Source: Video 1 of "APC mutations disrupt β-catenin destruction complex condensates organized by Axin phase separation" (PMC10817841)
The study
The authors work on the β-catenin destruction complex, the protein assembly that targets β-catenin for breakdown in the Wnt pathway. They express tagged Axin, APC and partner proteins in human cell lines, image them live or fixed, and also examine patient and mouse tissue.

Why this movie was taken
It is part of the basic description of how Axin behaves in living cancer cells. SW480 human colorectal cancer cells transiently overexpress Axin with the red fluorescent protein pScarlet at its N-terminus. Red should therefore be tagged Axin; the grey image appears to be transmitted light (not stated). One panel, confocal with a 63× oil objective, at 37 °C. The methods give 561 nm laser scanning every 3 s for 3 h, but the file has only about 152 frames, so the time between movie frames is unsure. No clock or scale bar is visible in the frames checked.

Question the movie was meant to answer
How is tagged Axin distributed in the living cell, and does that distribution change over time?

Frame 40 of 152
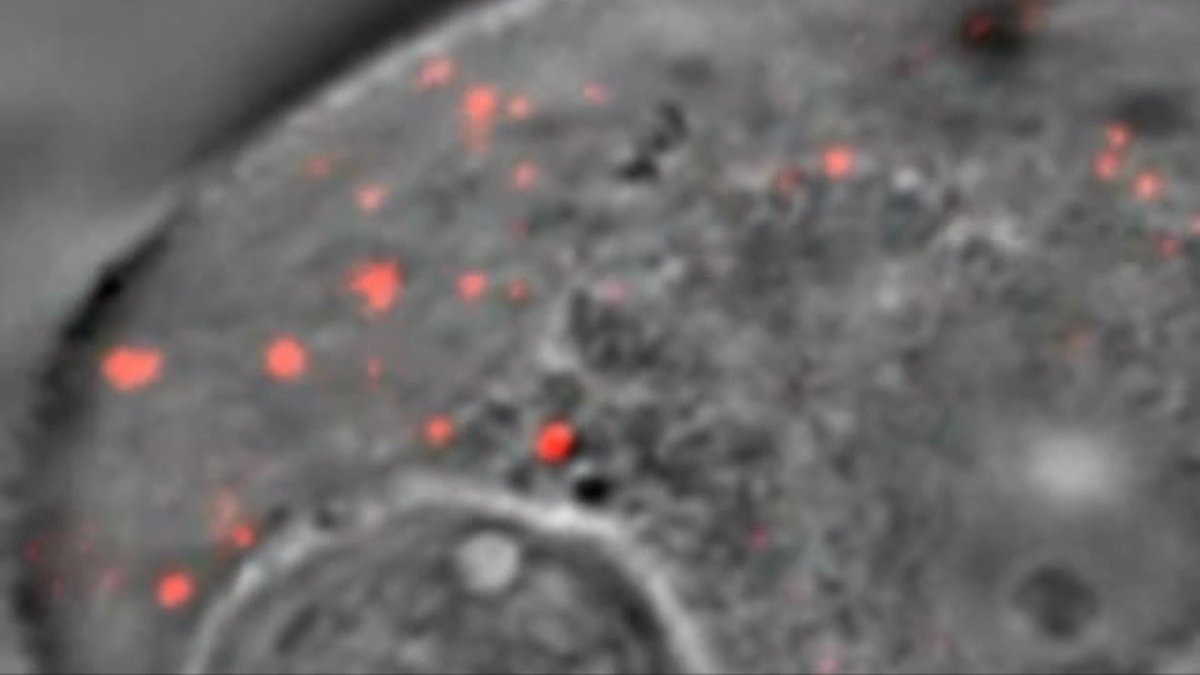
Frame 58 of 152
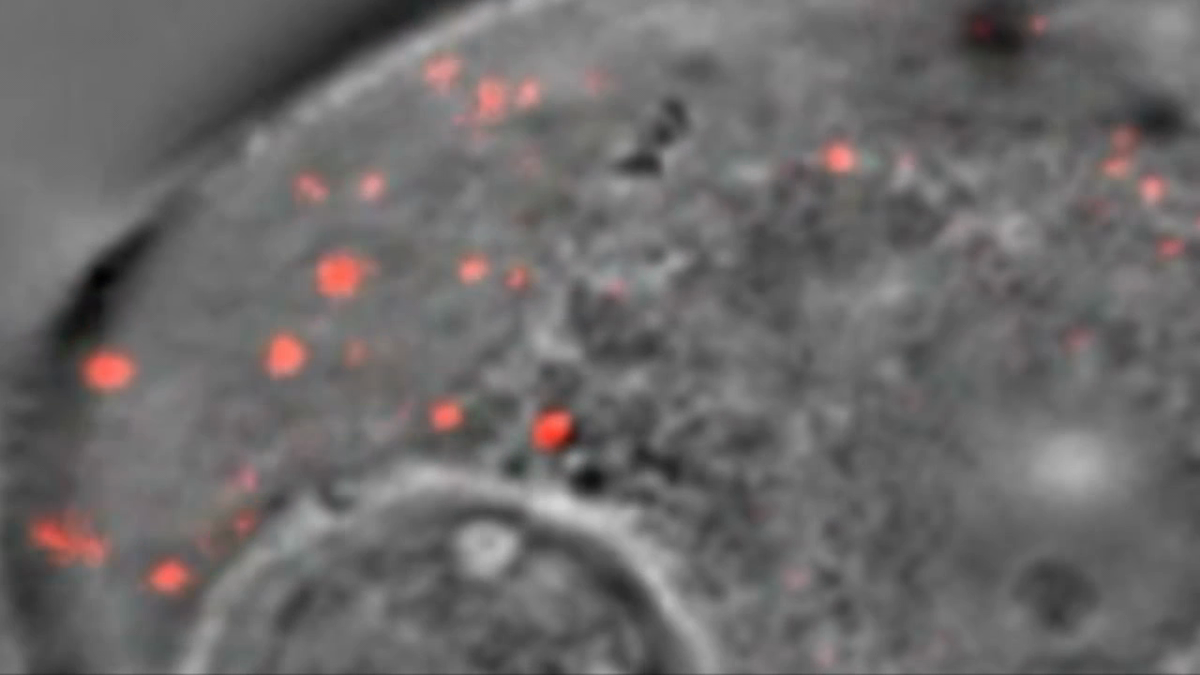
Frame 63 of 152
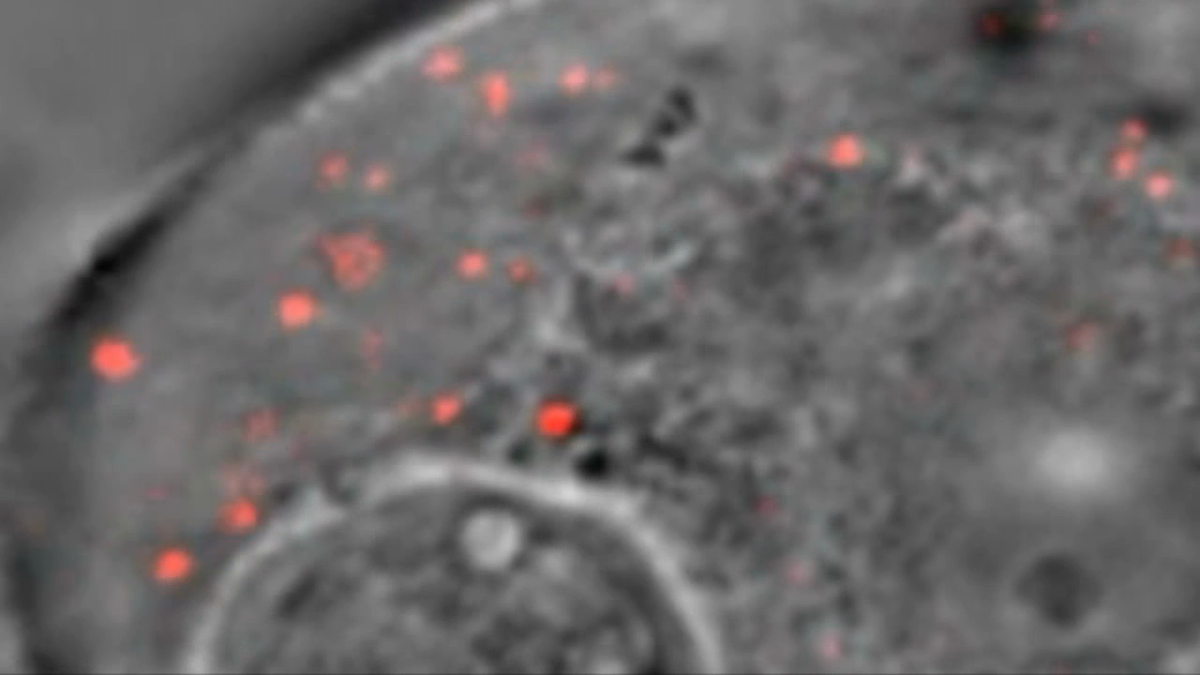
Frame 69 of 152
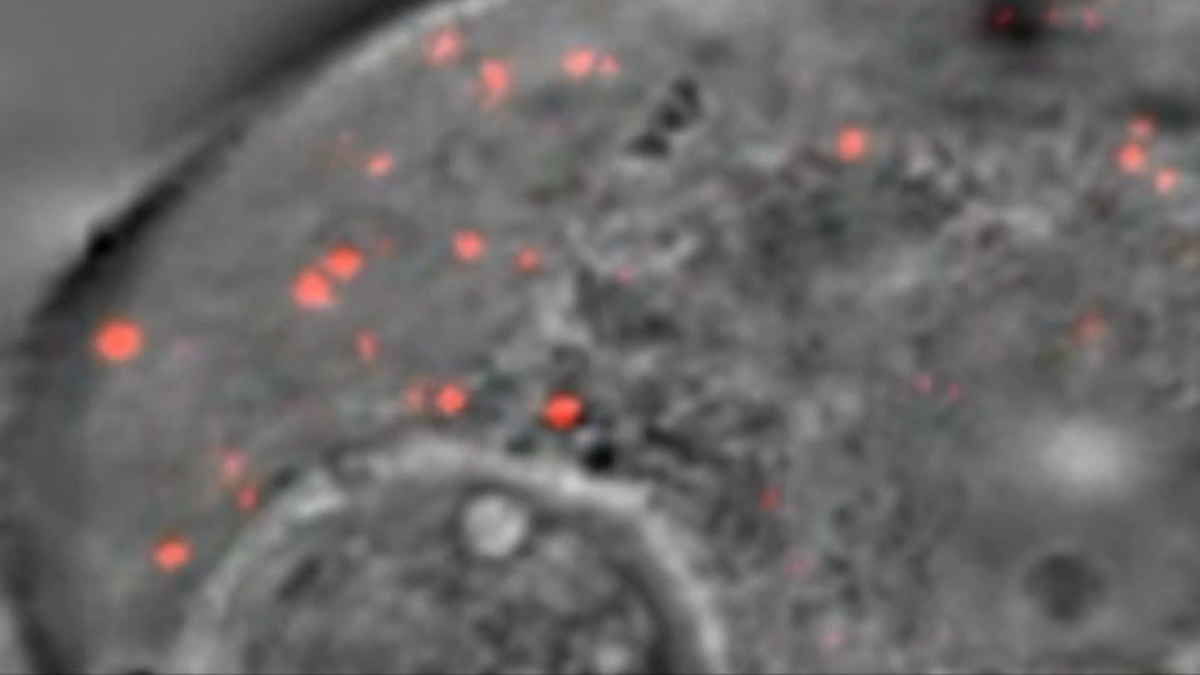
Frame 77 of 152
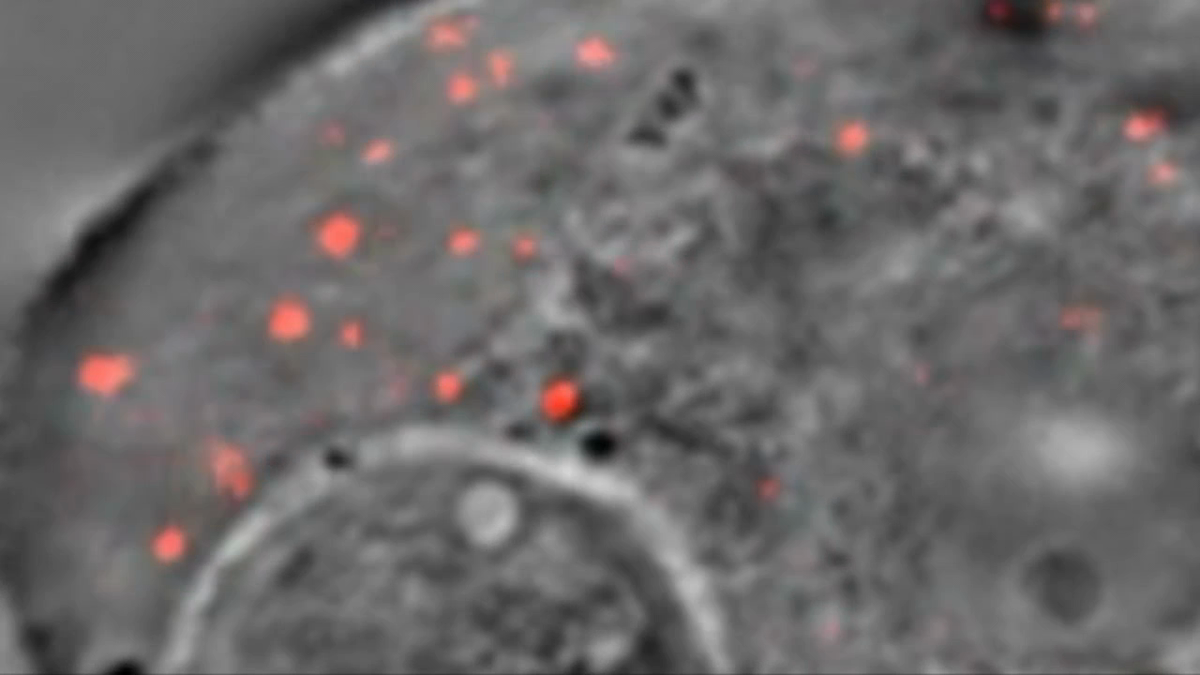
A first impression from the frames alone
The 'lost' marginal Axin assembly is back at the same place in the cell. Seen: the lower marginal body breaks into specks by frame 37, recurs as a streak at frames 57-58 and is absent from frame 60. Whole-cell drift then carries the site to the edge of the field. A body sits there again at about frames 100 and 108, and again at frames 151-152. Measured by eye against the stable bright body beside the dark granules, its offset is almost the same as at frames 20-22. My notes treated this assembly as gone and did not record the return. Inference: Axin either remains at a fixed site (membrane, cytoskeleton or organelle) and alternates between loose and dense states, or one intact, anchored body moves in and out of the focal plane. Both readings weaken permanent disassembly.

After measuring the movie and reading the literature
Vanished Axin clump reappears near the cell edge
In one cancer cell, a clump of tagged Axin near the cell edge vanished and returned several times, and a clump was later seen at nearly the same place, so its disappearance cannot be read as permanent breakdown; the movie cannot tell whether it left the thin optical slice, fell apart and re-formed, or was replaced.

An assembly of tagged Axin at the left margin of one SW480 cell breaks into specks and vanishes. The first reader noticed that a body is back there late in the movie. This holds, for one site in one cell. What cannot be tested here is why: the file has no z-stack, its red is display-thresholded, and nothing tracks the body through frames 60-98.

Relative to the bright body beside the dark granules, the original lies 483-502 px left and 112-150 px below in frames 16-36. With duplicates removed, there are four losses and three returns to dense while the site is fully in view; the reader missed the blinks at frames 5 and 11. Signal is then zero from 60 to 98, with the site whole to frame 84 and 56% in view at 98. Bodies clipped by the border then appear at frames 99-100, 108 and 150-152, near (-490,+115), (-478,+121) and (-500,+117). Rim registration agrees. Most of the site is out of view in frames 101-147.

The authors' uncropped Fig. S3F shows a compact body at the lower margin at 19 and 23 min, 10-30 px further left than the frame 16-36 range by hand scaling. The paper does not mention it.

'Fixed site' is not supported. The body wanders over 85 px in y, its neighbour over 18.

My preferred reading, inferred at about 55%, is one mobile, loosely confined body leaving and re-entering the optical slice. The rest of the field changes by no more than 4% at the losses at frames 5, 11, 37 and 60, so field-wide focus or bleaching is not responsible. The body's 20-degree tilt is consistent across 24 frames and differs from the upper marginal body's 2 degrees. Another, inner body also dims to specks and recovers.

Against it: the broad speck clouds also fit dispersal, transmitted light shows no clear edge movement at two of three tested losses, and the late bodies are too clipped to compare tilt. Replacement by a body from outside the crop is about 25%; loosening and re-condensation about 18%.

So the reader's caution against permanent disassembly stands; a fixed anchor does not. Nearest work is the source itself, which calls puncta dynamic, and SW480 degradasome imaging with whole-cell stacks. New here is only the count of returns at one site.

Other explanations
1. Replacement: the first body was lost or left and another entered from outside the crop. About 25%. For: 39 empty frames (60-98) with no link; late bodies seen only at the border. Against: similar position, height and brightness. The upper marginal body is not the source; it is still separately present at (-454,-38) in frame 99 and (-444,-39) in frame 152.

2. Axin disperses and re-condenses in a marginal zone. About 18%. For: broad speck clouds at frames 48-56 before the dense streak at 57-58. Against: position wanders over 85 px; loss and return within one movie frame at 10-12. Not excluded, because thresholding prevents a conservation test.

3. Display or encoding fault. About 2%. Against: other bodies unchanged at frame 11.

Whole-cell drift as the sole cause is rejected: the zeros at frames 11 and 60-84 fall while the registered site is fully in view.

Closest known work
Nearest opened: PMC10817841 (source; text passages and supplement): same cell, dynamic and fusing puncta; the return can be seen in Fig. S3F but is not described. Left as new: only the count of losses and returns at this one marginal site.

PMC5249069 (passages opened): SW480 degradasomes called highly dynamic; GFP-TNKS1 imaged as whole-cell stacks every 10 min, counting degradasomes rather than following one body.

PMC7562749 (passages opened): Axin/APC condensates, droplet fusion in vitro, rapid assembly and disassembly proposed; no recurrence at one site in the passages read.

PMC5154497 (passages opened): endogenous Drosophila Axin in membrane-proximal puncta in stained tissue. Same: peripheral puncta. Differs: organism, expression level, no recurrence in the passages read.

PMC4773256 (passages opened): TNKSi-induced axin puncta; no return of a punctum in the passages read.

PMC9655878 (search abstract only): osmotically reversible MxA condensates; different protein and an imposed stimulus.

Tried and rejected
Margin template registration was unusable (match down to 0.77; hit its window edge). Automated tracking of inner bodies failed and its correlations are discarded, including the -0.45 for the upper body, whose track starts in the frames where it was still appearing. The fixed inner ROIs in a check overlap neighbouring bodies, so only peaks are used. The grey-level test of edge movement was mostly negative. Elongation as an identity mark was dropped because the other marginal body is also elongated; only the tilt difference is kept. Time conversion was dropped: Fig. S3F fits about 10 s or about 19 s per frame, depending on which frame is its zero.

